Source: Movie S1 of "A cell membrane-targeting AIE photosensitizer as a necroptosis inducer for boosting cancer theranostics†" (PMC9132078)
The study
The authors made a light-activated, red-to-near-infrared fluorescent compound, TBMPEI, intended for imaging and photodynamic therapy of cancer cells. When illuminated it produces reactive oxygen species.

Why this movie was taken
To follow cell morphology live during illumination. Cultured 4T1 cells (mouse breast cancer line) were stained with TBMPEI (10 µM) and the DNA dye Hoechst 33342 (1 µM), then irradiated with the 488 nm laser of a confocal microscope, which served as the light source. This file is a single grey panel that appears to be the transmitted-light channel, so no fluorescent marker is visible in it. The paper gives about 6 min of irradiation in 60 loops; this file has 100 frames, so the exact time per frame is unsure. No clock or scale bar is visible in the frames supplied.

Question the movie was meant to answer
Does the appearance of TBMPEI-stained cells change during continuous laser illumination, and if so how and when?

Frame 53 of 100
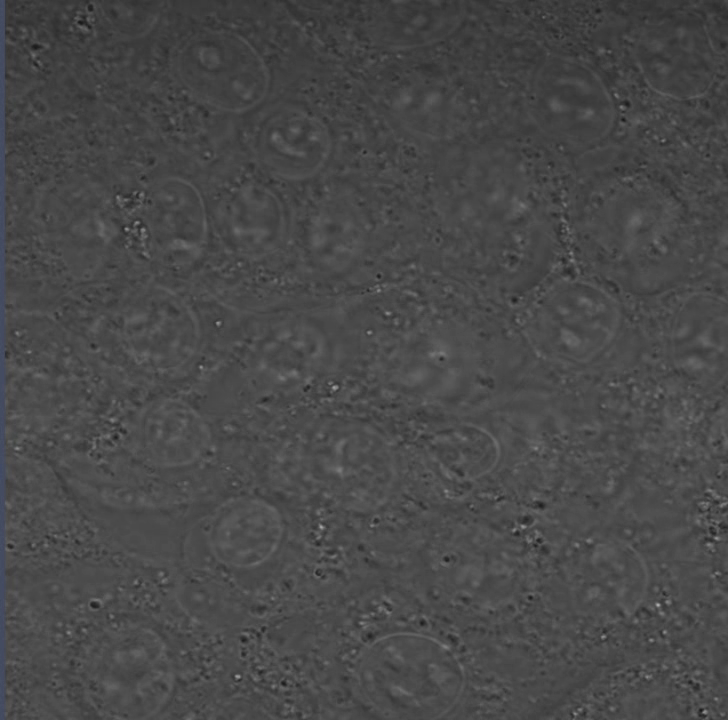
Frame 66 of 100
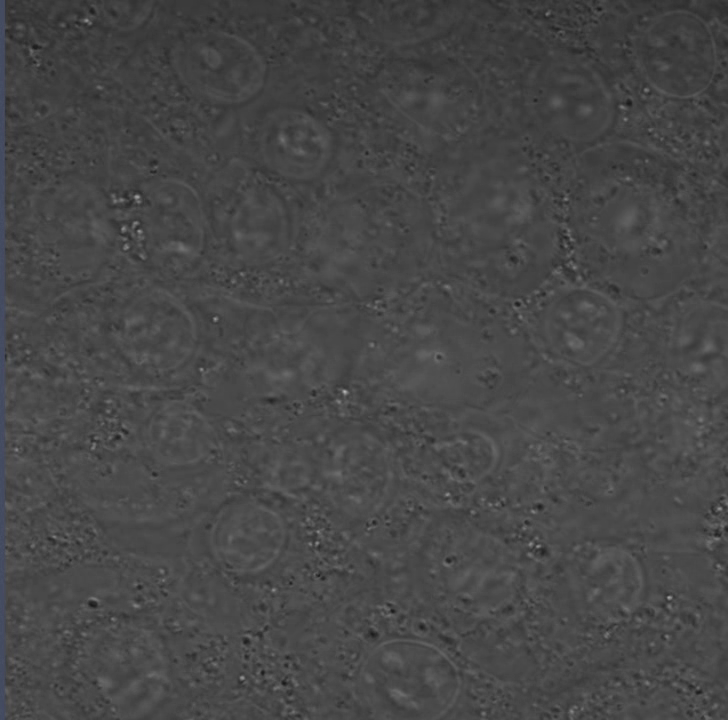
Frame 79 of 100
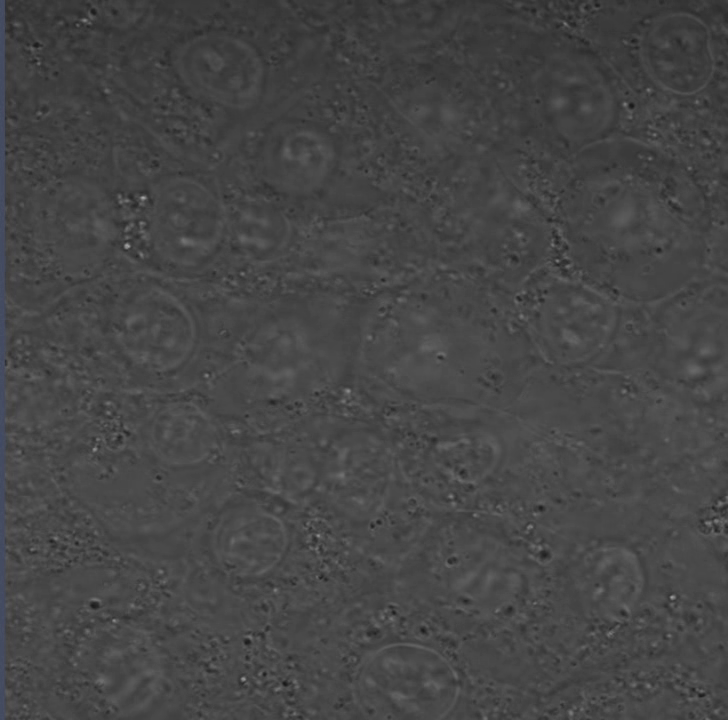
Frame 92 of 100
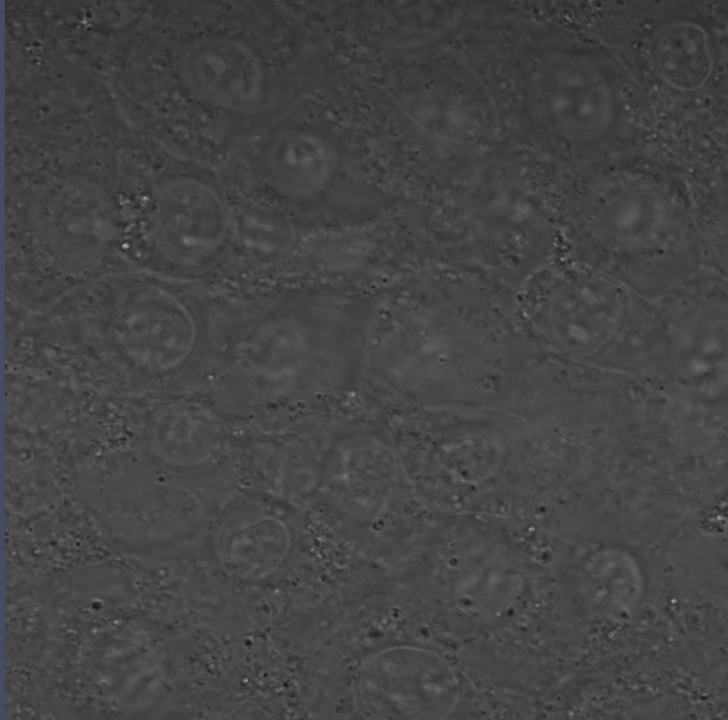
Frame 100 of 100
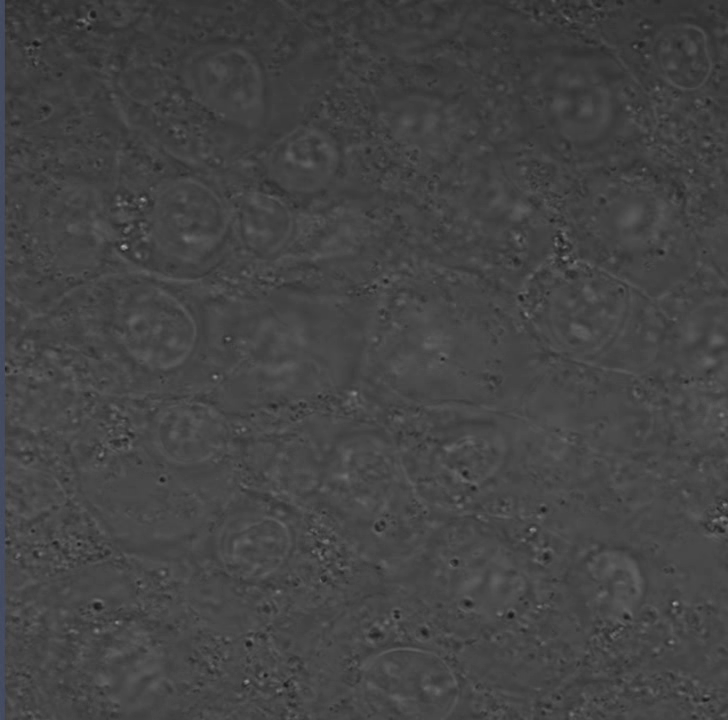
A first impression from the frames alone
Sudden deflations may form two local chains of neighbouring cells. Seen: after about 69 frames without a recorded deflation, five occur in 24 frames, and they appear to group spatially: one series around the tall oval nucleus, the broad cell and the upper-middle cell, another in the pair above the nucleus right of the central cell. Inference: each deflation could unload its neighbours so that they expand and then tear, or leaked contents or lipid oxidation could pass between cells. Lytic death spreading between cells is known in some other systems. Independent cells crossing a similar damage threshold would also give a late cluster, so a spatial statistic is needed.

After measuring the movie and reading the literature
Swollen cells deflate suddenly, near each other
In one field of light-damaged cancer cells, five touching cells each shrank abruptly and the cells beside them were drawn inward, but the order of the collapses gives no evidence that one cell's collapse set off the next.

The tests that would show spread of death between cells cannot be run here: there are no unlit cells, no second treated field, no permeability dye and no inhibitor. The test that can be run, the order of events, gives no sign of spread.

4T1 cells stained with a membrane photosensitiser change shape under the 488 nm laser. The first reader saw five sudden deflations and proposed two chains of neighbours.

All five are real. Optical flow shows brief, cell-sized inward motion at frames 70, 72, 76, 90 and 93, and the TBMPEI movie of the same field shows one cell outline moving inward each time. The cells lose 13-21% of section area. Four of five had swollen by 18-46% since frame 31; C had not passed its early size. The control without TBMPEI shows no event, but ends at frame 60.

Two parts of the observation fail. The first 69 frames are not quiet: abrupt local movements occur at 43, 52 and 56, and cell O shrinks at 56. And the five cells form one connected patch, not two chains.

They share more borders than random cells would (6 against 1.8, p=0.004), but this was a test on cells picked for looking grouped. It weakens to p=0.13 with O and D, 0.36 with an edge event, and 0.07 against upper-field cells only. Adjacent cells collapsed 14.8 frames apart, against 12.8 shuffled (p=0.87), and 1 of 4 successive pairs touch. The test could have reached p=0.017: a tight chain would have shown, a weak one not.

The first mechanical step is seen. In 22 of 26 neighbour-event pairs, texture inside the neighbour moved towards the collapsing cell in that frame, while non-neighbours hardly moved. The second step, stretch leading to failure, rests on one cell, G. H and I also gained area and survived, E slowed after B fell, and C gained nothing when A fell. At least seven other cells swelled by 16-41% without collapse. My area bookkeeping was partly forced by the segmentation and is withdrawn as evidence.

I hold at about 70% that the cells collapse largely on their own schedule and pull neighbours inward. Tearing is inferred; retraction in height is not excluded. In G alone the visible nuclear section almost doubled at collapse, probably by returning towards focus; three of five nuclei could not be measured.

The paper reports swelling and membrane loss, not deflation, timing or neighbours. The nearest opened work is contact spread of ferroptosis, PMC11947162. What remains new is small: timed collapses in five cells of one field.

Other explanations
(1) Mechanical relay (about 13%). For: neighbours are pulled inward (22 of 26); G rose 4-5% beyond its trend at each of the A, B and C events and collapsed at 93. Against: H and I gained 7.1% and 1.8% at B, and I 2.9% at C, and neither collapsed by frame 100. E gained only 0.6% beyond its own trend when B fell and slowed from 0.94 to 0.45%/frame. C lost 1.0% beyond trend when A fell. Order test null.
(2) Chemical or lipid-peroxide spread (about 5%). For: malondialdehyde rises in bulk in the paper (Fig. S18). Against: no ordered front; A-B (257 px, 2 frames) and E-G (295 px, 3 frames) are not adjacent. Needs unlit cells.
(3) Uneven light or dye, or cell state, as cause of the grouping (about 35%, compatible with the best explanation). Initial TBMPEI signal gives no difference (p=0.69), area gain borderline (p=0.055); the light profile is unknown.
(4) Retraction in height rather than rupture (about 25% for some events). For: outlines stay closed; G's nuclear section grew at collapse. Not separable here.
(5) Stage, focus or codec artefact (<3%): local, convergent, two channels, not at refresh frames.

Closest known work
Nearest opened: PMC11947162 (passages; Nat Commun 2025), light-driven ferroptosis spreading to touching neighbours, with a Hopkins clustering statistic and contact manipulation. Same: light-triggered death and the neighbour question. Differs: bystanders there are untreated; here all cells are lit and no order is seen.
PMC11639682 (passages; Nature 2024): ferroptotic waves at a constant speed of about 5.5 um/min. No front here.
PMC2939899 (passages; PLoS One 2010): photosensitiser necrosis within minutes by membrane permeabilisation; no single-cell collapse times in passages read.
PMC10657445 (passages; Cell Death Dis 2023): swelling activates NINJ1 and permeabilisation; a possible executor, untested here.
Abstracts only: PMC10987646, PMC3720895, PMC6829494, PMC8533914. Riegman 2020 (PMC7644276) could not be opened.
Left as new: timed, abrupt section-area collapses in 5 cells of one sheet with measured neighbour inward motion. I found no paper with this for photodynamic damage in a limited search, but it is a variant of known swelling-then-lysis.

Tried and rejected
Two-chain grouping: rejected by adjacency. Relay by order: 120 permutations, null. Dye signal as cause of grouping: null.
Withdrawn from my first draft: (a) neighbour gains of 71-108% of the lost area as evidence, because watershed regions tile the field and so gains are forced, and drift inflated them; with drift removed A's neighbours took 736 of 2033 px, the others 90-104%, and 16 of 26 neighbours gained >2%, one of them (A at C, +36%) a trend-extrapolation error. Replaced by texture motion. (b) E's '+5.7% step' after B: it was steady swelling; 0.6% remains.
Area jumps of N, P, b (35-43) and Y (80-88) taken as probable segmentation hand-offs, not counted. Hoechst loss at collapse as rupture marker: not seen.

